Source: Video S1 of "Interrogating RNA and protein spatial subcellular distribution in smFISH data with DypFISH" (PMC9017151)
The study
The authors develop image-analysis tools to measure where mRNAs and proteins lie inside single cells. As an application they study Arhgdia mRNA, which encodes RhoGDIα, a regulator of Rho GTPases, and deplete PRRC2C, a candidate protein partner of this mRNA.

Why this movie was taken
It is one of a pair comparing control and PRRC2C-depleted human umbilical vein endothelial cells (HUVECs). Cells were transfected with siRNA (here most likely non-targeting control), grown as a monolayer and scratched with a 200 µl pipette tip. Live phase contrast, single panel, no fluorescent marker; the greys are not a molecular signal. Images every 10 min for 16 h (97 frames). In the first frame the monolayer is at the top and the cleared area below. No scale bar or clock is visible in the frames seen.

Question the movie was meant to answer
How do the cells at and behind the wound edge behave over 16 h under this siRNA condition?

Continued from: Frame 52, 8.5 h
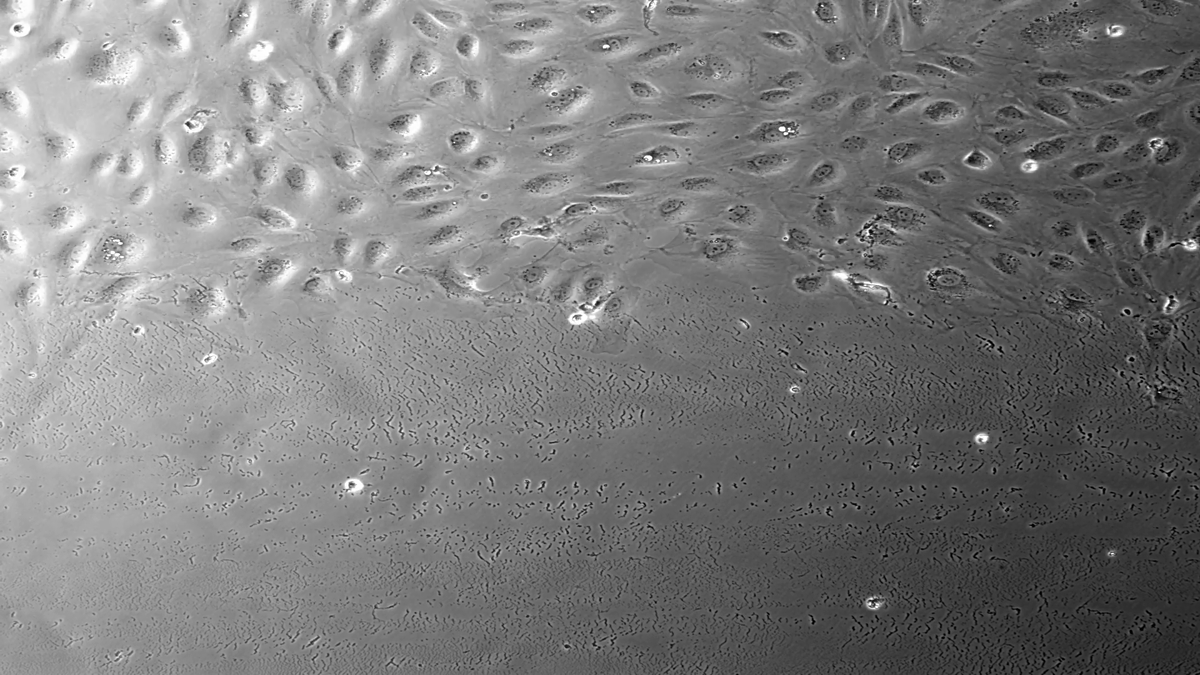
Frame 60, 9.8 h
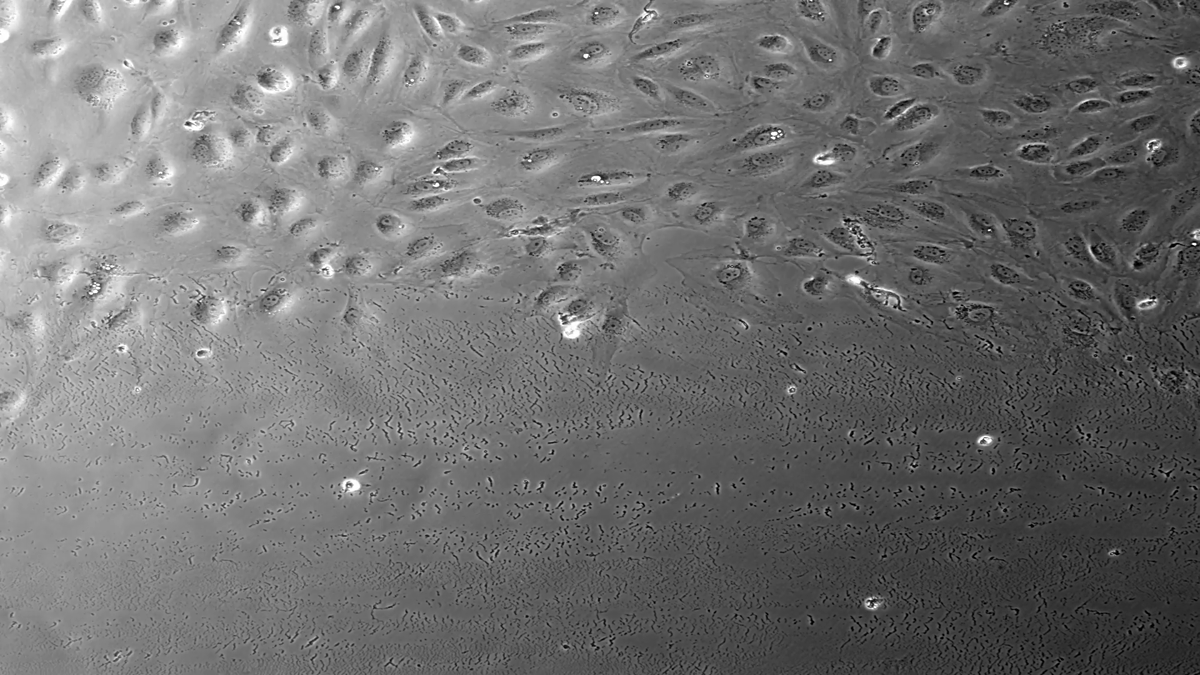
The wound edge now engages at several separate places, so colonisation is less dependent on one leading file. At the end opposite the earlier lead cell, several front nuclei move toward the gap by up to about a nuclear length, crossing debris at the old margin. One contracts into a dark, refractile body at about 9.2 h, then flattens and sends a fine process forward by 9.7–9.8 h, consistent with contraction followed by renewed Rac-driven spreading. The vesicle-rich cell behind it follows. Another cell, well ahead, enters from outside the field from about 9.2 h.

Near the middle, a cell carries its nucleus beyond the debris behind a tapered lamella. Its neighbour advances under a broad fan while the clear patch between them enlarges, suggesting that their diverging traction outpaces filling.

At the far end, the lead cell migrates obliquely out of view soon after 9.2 h. The foremost cell there now is its follower, which has advanced about two nuclear lengths since 8.5 h along nearly the same path. Deeper nuclei remain largely parallel to the wound.

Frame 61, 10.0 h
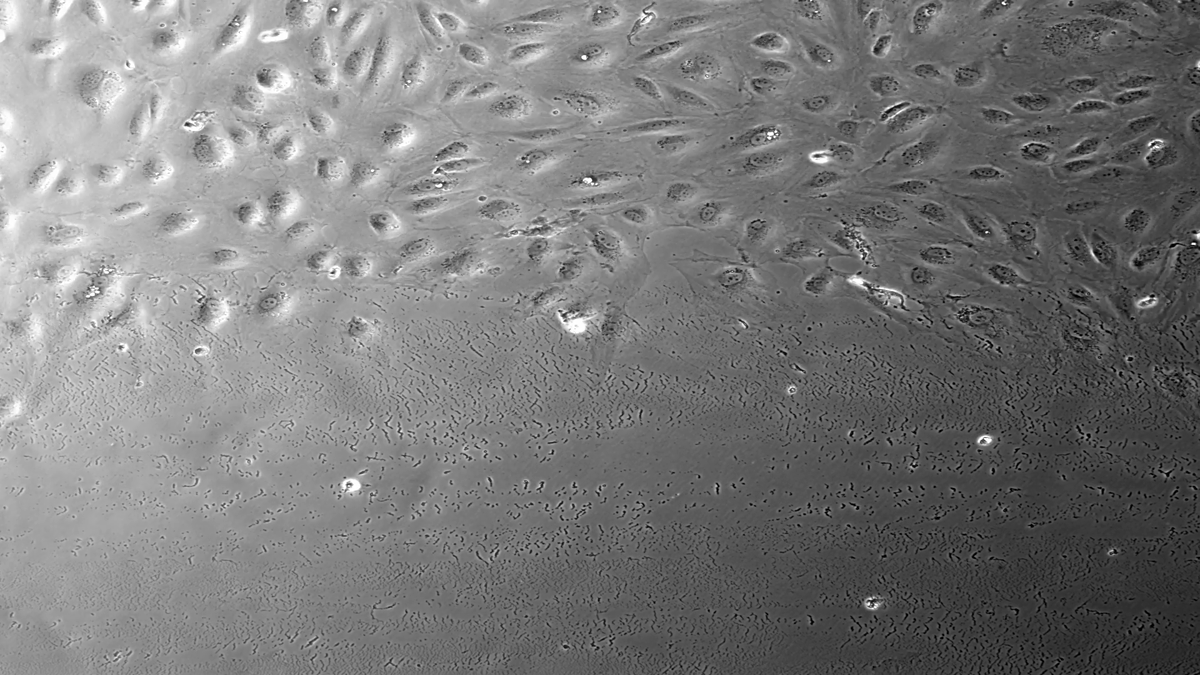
The endothelial front gains a little ground over these 10 minutes, mostly by cell bodies catching up with earlier protrusions. The clearest case lies between the crumpled material and the end opposite the far end. A front cell that had trailed a narrow process toward the sheet loses this taper, rounds up, and moves its nucleus less than a nuclear length onto the scored substrate. This fits rear adhesions letting go under Rho-driven actomyosin contraction.

At the far end, two spread, granular front cells creep forward slightly, and the nucleus behind one edges after it. Their thin margins blend into the residue, so lamellipodial advance there is hard to judge.

Near the middle, the fan-bearing cell keeps its fine rear strands and the clear patch behind it stays open, so traction still outpaces filling. Within the sheet, one cell turns from oval to angular, probably local contraction. Most other nuclei keep their orientation.

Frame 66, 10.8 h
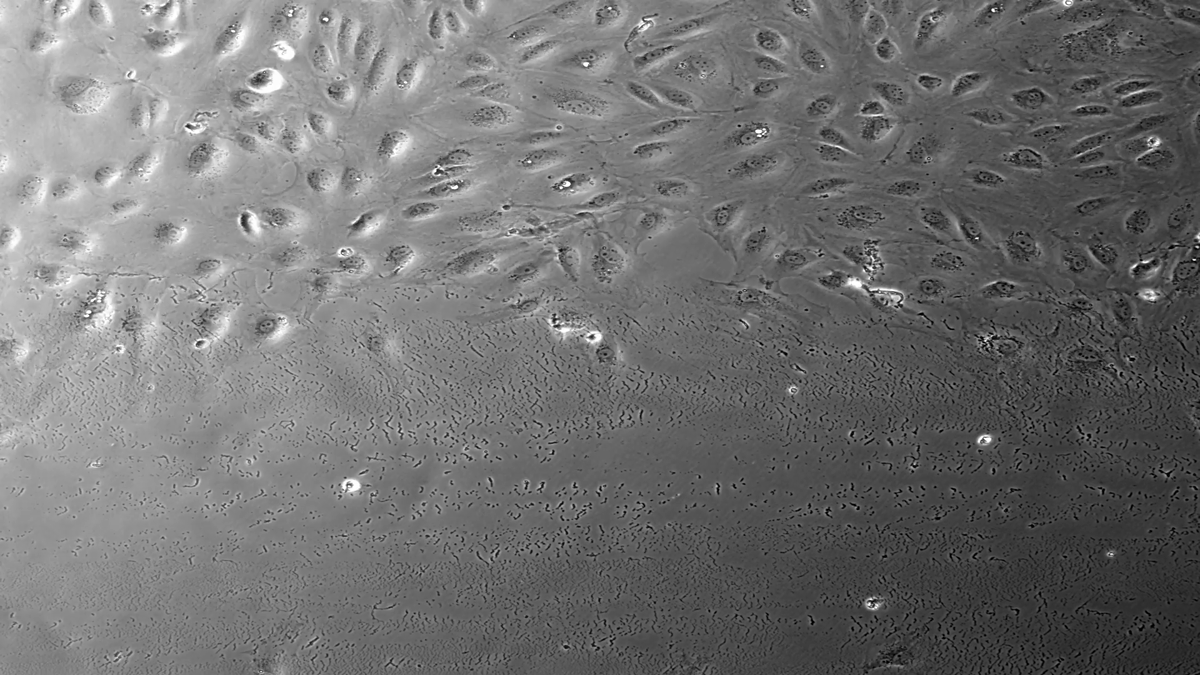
The endothelial front now advances on a broader scale, with nuclei moving onto the scored substrate at several separate points. At the end opposite the far end, the vesicle-rich cell and front cells beside it move toward the gap by up to about a nuclear length. The cell that entered ahead of them leaves view by about 10.3 h. At the far end, two granular front cells also advance, while the former follower migrates out of view by about 10.8 h, as its leader did earlier.

Beside the crumpled material, a cell carries its nucleus past the debris, part of which breaks away by 10.7 h. The fan-bearing cell stretches along the wound while moving forward, and the clear patch behind it more than doubles. Forward traction probably still outpaces filling from behind.

Across the gap, two granular bodies enter from the opposite side of the field by 10.7 h, probably cells from the opposing wound margin.

Within the sheet, one cell tightens into a refractile body by 10.3 h and remains compact without visible daughters; contraction or early mitosis could explain it.

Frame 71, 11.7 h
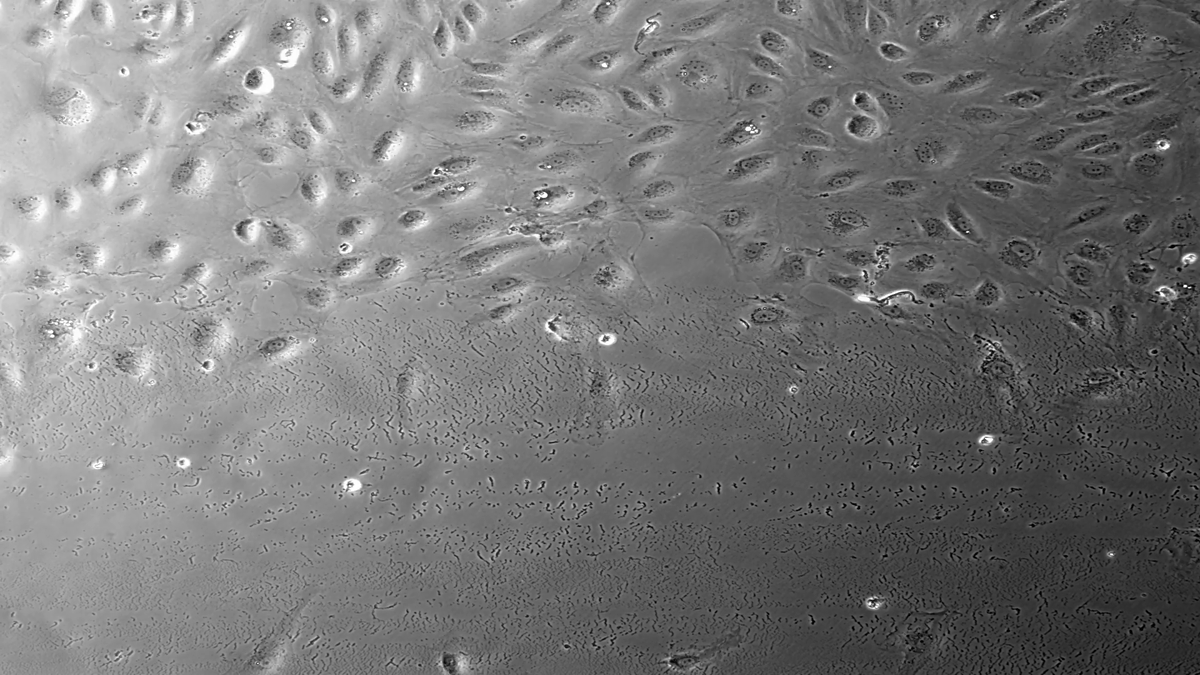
The endothelial front is now colonising the wound through individual leaders pointed into the gap, and cells from the opposing margin are joining in. Beside the crumpled material, the leading cell carries its body about a nuclear length farther. Between it and the end opposite the far end, another leader compacts at about 11.2 h, then stretches toward the gap by 11.7 h, probably alternating actomyosin contraction with Rac-driven protrusion. At the far end, the granular front cells also advance, one clearly elongating forward.

The bodies across the gap are confirmed as cells: one extends a long process toward the gap, another shows a sharp curved front at 11.0 h, then spreads. Two more enter from that margin by 11.7 h, and a third from the side near the far end; the last could be an earlier leader returning.

The vesicle-rich cell instead shifts mainly along the wound. Behind it, clear patches enlarge from about 11.0–11.3 h. The central patch widens until bare substrate runs unbroken from it into the wound, so it is now a bay between two advancing groups rather than an enclosed hole. Deeper in the sheet, a cell beside a compact neighbour rounds up without visible daughters; early mitosis or contraction could explain it.

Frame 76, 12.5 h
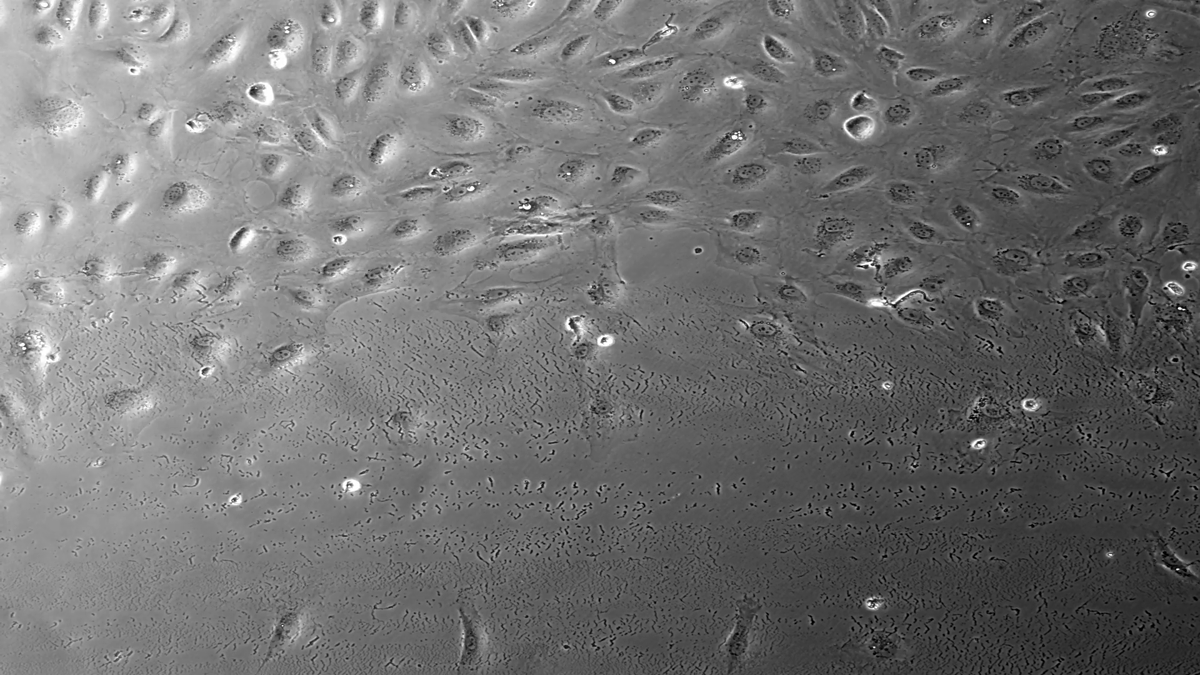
The front still advances through individual leaders, and their bodies now catch up with earlier extensions. The leader between the crumpled material and the end opposite the far end moves about a nuclear length into the gap, but its long forward process shortens and it compacts. At the far end, a granular leader tightens into a spindle by 12.0 h, swings along the wound by 12.2 h, then spreads again about a nuclear length ahead, supporting alternating contraction and Rac-driven spreading. Behind it, several cells lengthen toward the gap, so forward polarity may be reaching the next row.

Across the wound, two cells move forward, one lengthening into the gap; another turns toward it by 12.0 h. The cell that came in from the side by 11.7 h moves fully into view; whether it comes from the opposing margin or is an earlier leader is unknown.

A small clear patch in the sheet behind the vesicle-rich cell shrinks from 12.0 h, probably as neighbours spread into it, whereas the central bay stays open to the wound and widens along the edge. Two compact sheet cells become more refractile by 12.3–12.5 h without visible daughters, leaving mitosis, contraction or detachment possible.

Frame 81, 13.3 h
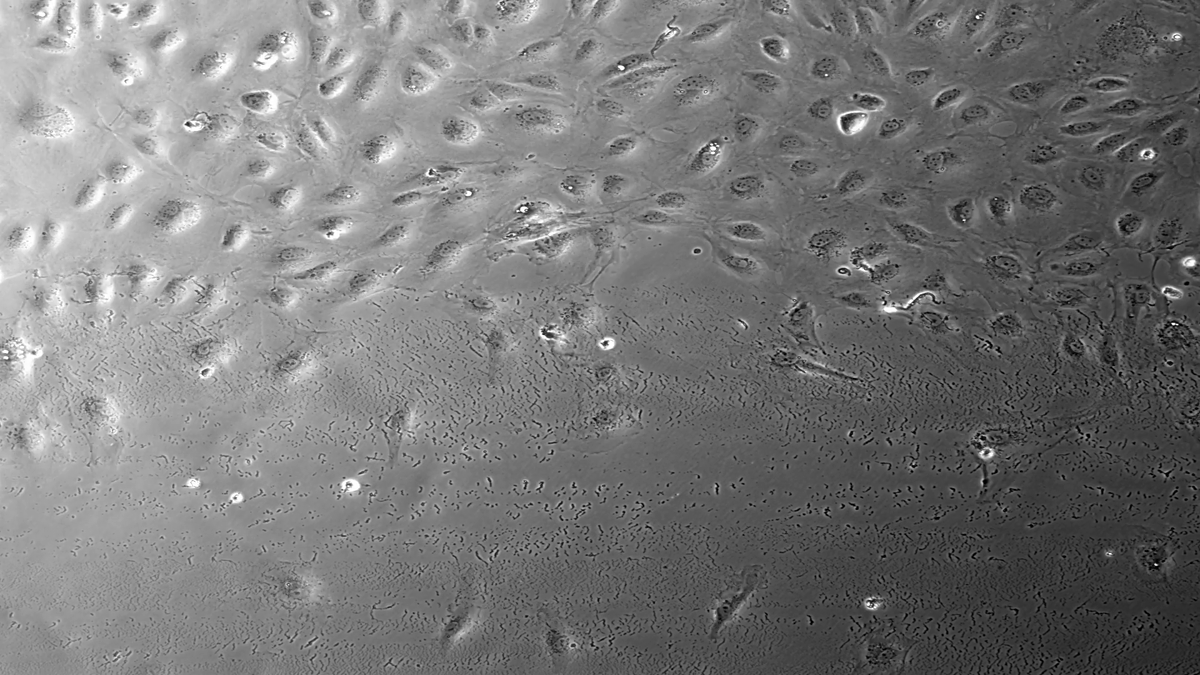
The endothelial front keeps colonising through leaders that repeatedly contract, turn and respread, so much of their effort does not become forward travel. At the far end, the granular leader collapses into a narrow bar along the wound at 12.8 h. Its nucleus ends up about a nuclear length farther on by 13.0 h, displacing a bright particle that had lain still on the substrate for hours. It then respreads and by 13.3 h sends a process into the gap without further nuclear advance. This supports cycles of actomyosin contraction and Rac-driven protrusion. Nearer the middle, a front cell moves forward but extends a long point obliquely along the wound, while the cell behind follows. The leader on the other side of the crumpled material regrows a forward process by 13.2–13.3 h.

From the opposing margin, three cells shift their bodies into the gap by up to a nuclear length or more, and another enters from 12.7 h.

The central bay stays open, with thin strands stretched across its side. Within the sheet, one refractile cell flattens by 13.2–13.3 h without daughters, favouring contraction over mitosis; another stays compact but becomes angular.

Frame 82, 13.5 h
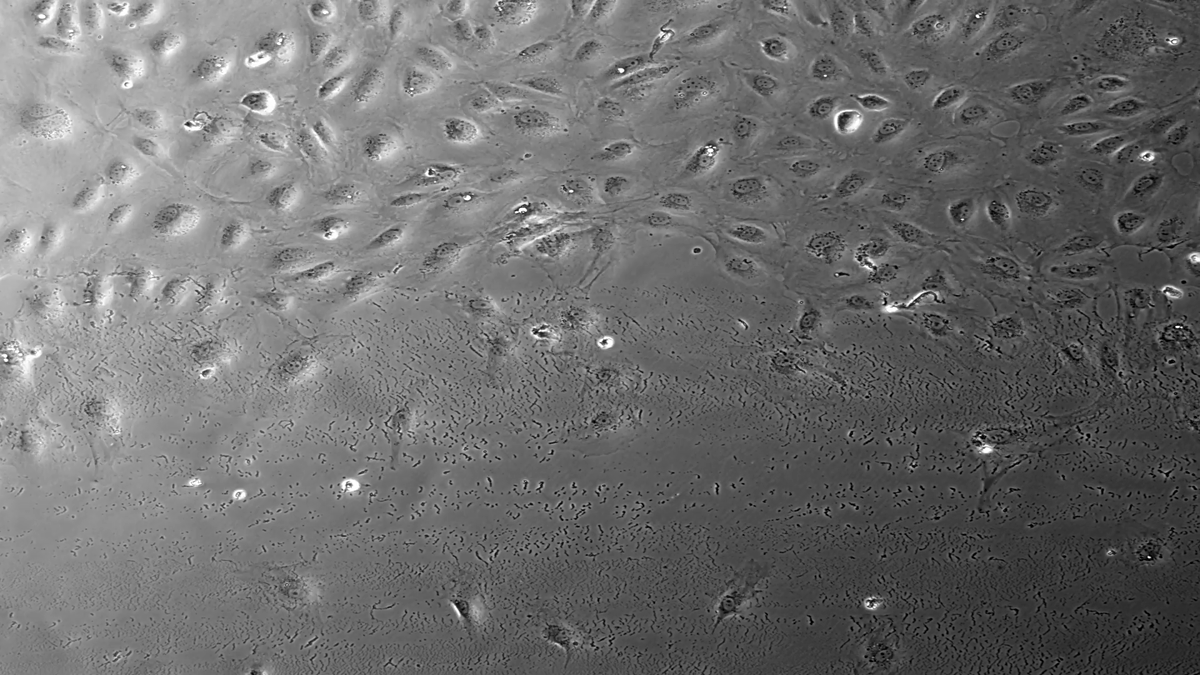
The leaders mostly convert thin protrusions into spread cytoplasm, or lose them, with little forward travel in these 10 minutes. At the far end, the granular leader broadens its narrow forward process into a triangular, webbed lamella while its nucleus barely moves. This is probably Rac-driven actin growth filling in between adhesions, with body translocation still to follow. Nearer the middle, the front cell withdraws its long oblique point and becomes broader and less polarised, so that extension was not a lasting commitment to direction. The cell behind it becomes more oval but hardly advances.

Cells from the opposing margin also diverge: one compacts and gains a bright edge, another draws in its thin skirt, and a third broadens toward the gap. A further cell body is just entering.

Within the sheet, the angular refractile cell becomes round again without daughters, so repeated contraction, mitotic rounding and loosening remain possible. The central clear patch stays open.

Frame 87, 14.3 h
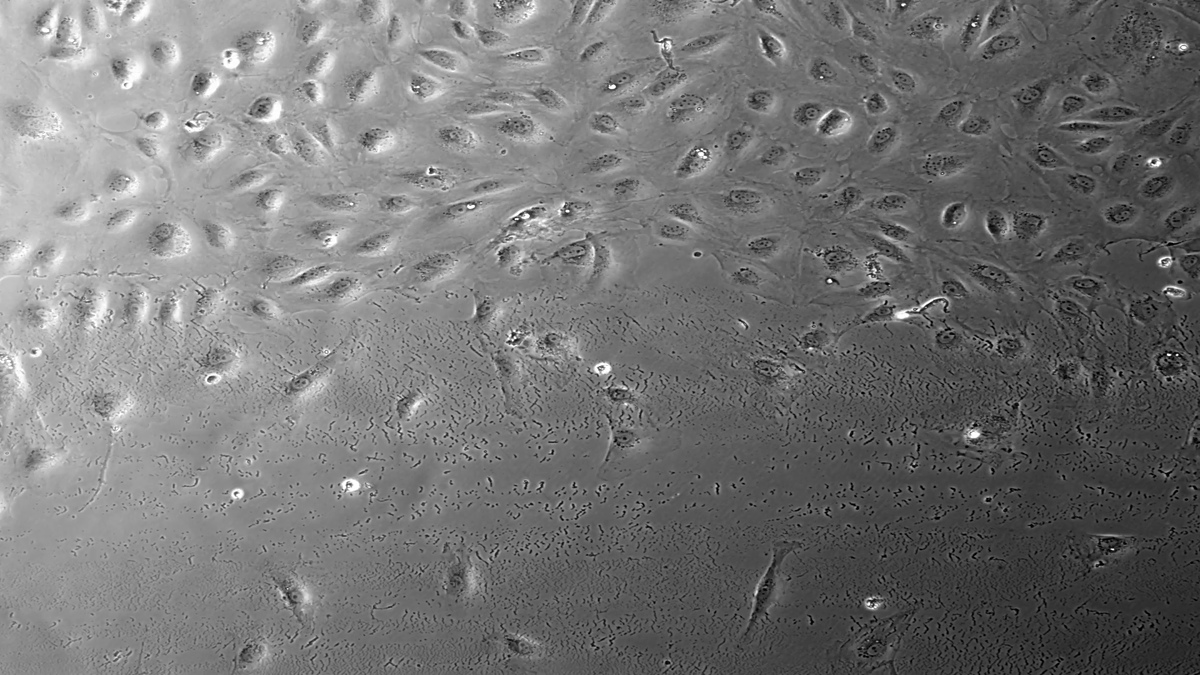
The edge now moves in two modes: leaders keep cycling through protrusion and retraction, while one stretch of the following row advances together. At the end opposite the far end, several neighbouring nuclei, lengthened toward the gap, shift about half a nuclear length or more across the old margin. This is the clearest local sign of shared polarity so far, although contact-mediated pull and parallel crawling cannot be separated. Ahead of them, one leader grows a long, thin process into the gap while its nucleus barely moves.

Elsewhere, forward processes fail: the leader nearer the middle retracts its process by 14.0 h, and the far-end leader's webbed lamella withdraws by 14.2 h, so contraction probably outpaced adhesion. That leader now draws the bright particle back with it, so the particle is attached to or held by the cell. Two cells in a middle file do carry their nuclei forward.

From the opposing margin, one cell stretches into a long spindle with a broad front facing the gap from 13.8 h; the cell that entered from the side turns along the wound. The gap and central bay stay open, and a smooth, sharply bordered opening appears just behind the far-end front from about 13.5 h. The round refractile sheet cell elongates without visible daughters, favouring contraction.

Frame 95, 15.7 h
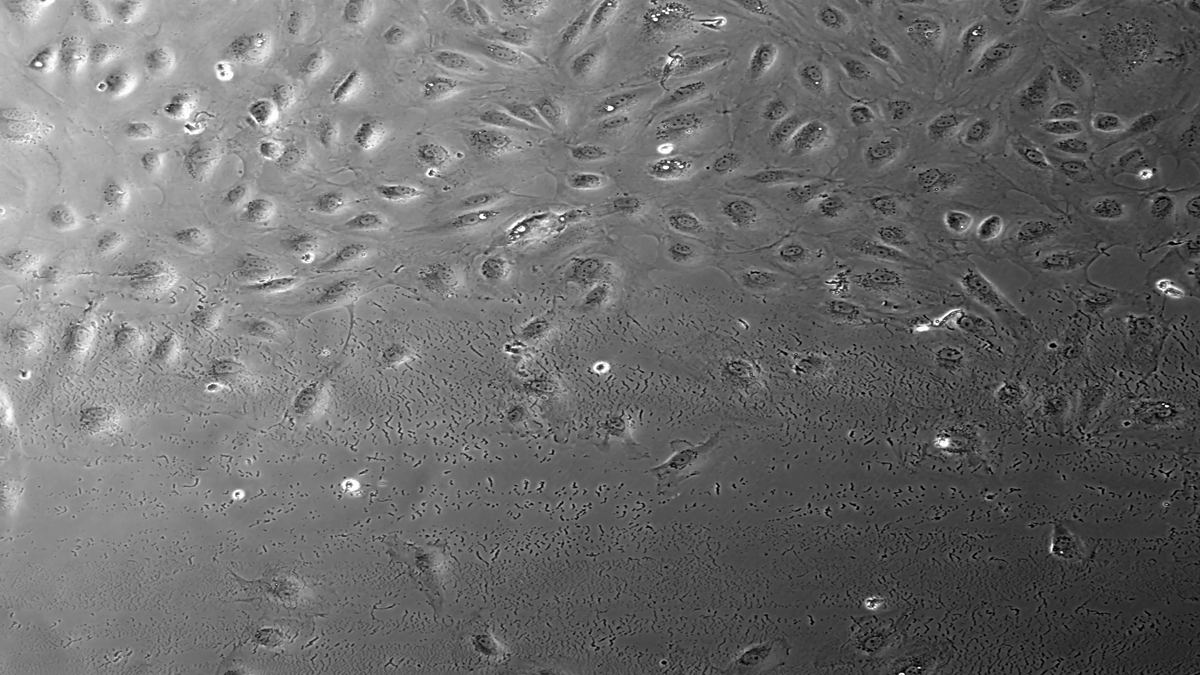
The sheet now advances partly as a collective, while lone cells in the gap still turn or retreat. At the end opposite the far end, the row of neighbouring nuclei moves steadily forward by another nuclear length or so. A broad granular cell with a clear, ring-like inclusion follows onto the old margin behind it, strengthening the case for shared polarity, though pull through junctions is still inferred. At the far end, several front nuclei advance similarly, and a cell behind them stretches toward the gap by 15.5 h, while the opening behind that front stays wide.

Leaders are less persistent. The long process ahead of the moving row is lost by about 14.7 h with little body advance. A middle leader travels obliquely, mostly along the wound. The far-end leader shifts sideways with the bright particle still attached. From the opposing margin, the spindle cell loses its forward process by 15.2 h and backs away by more than a nuclear length, probably because contraction overcame weak front adhesions; the cell that entered from the side drifts along the wound before turning inward.

Two rounded sheet cells resemble daughters, but both were already separate at 14.3 h. The gap remains open.

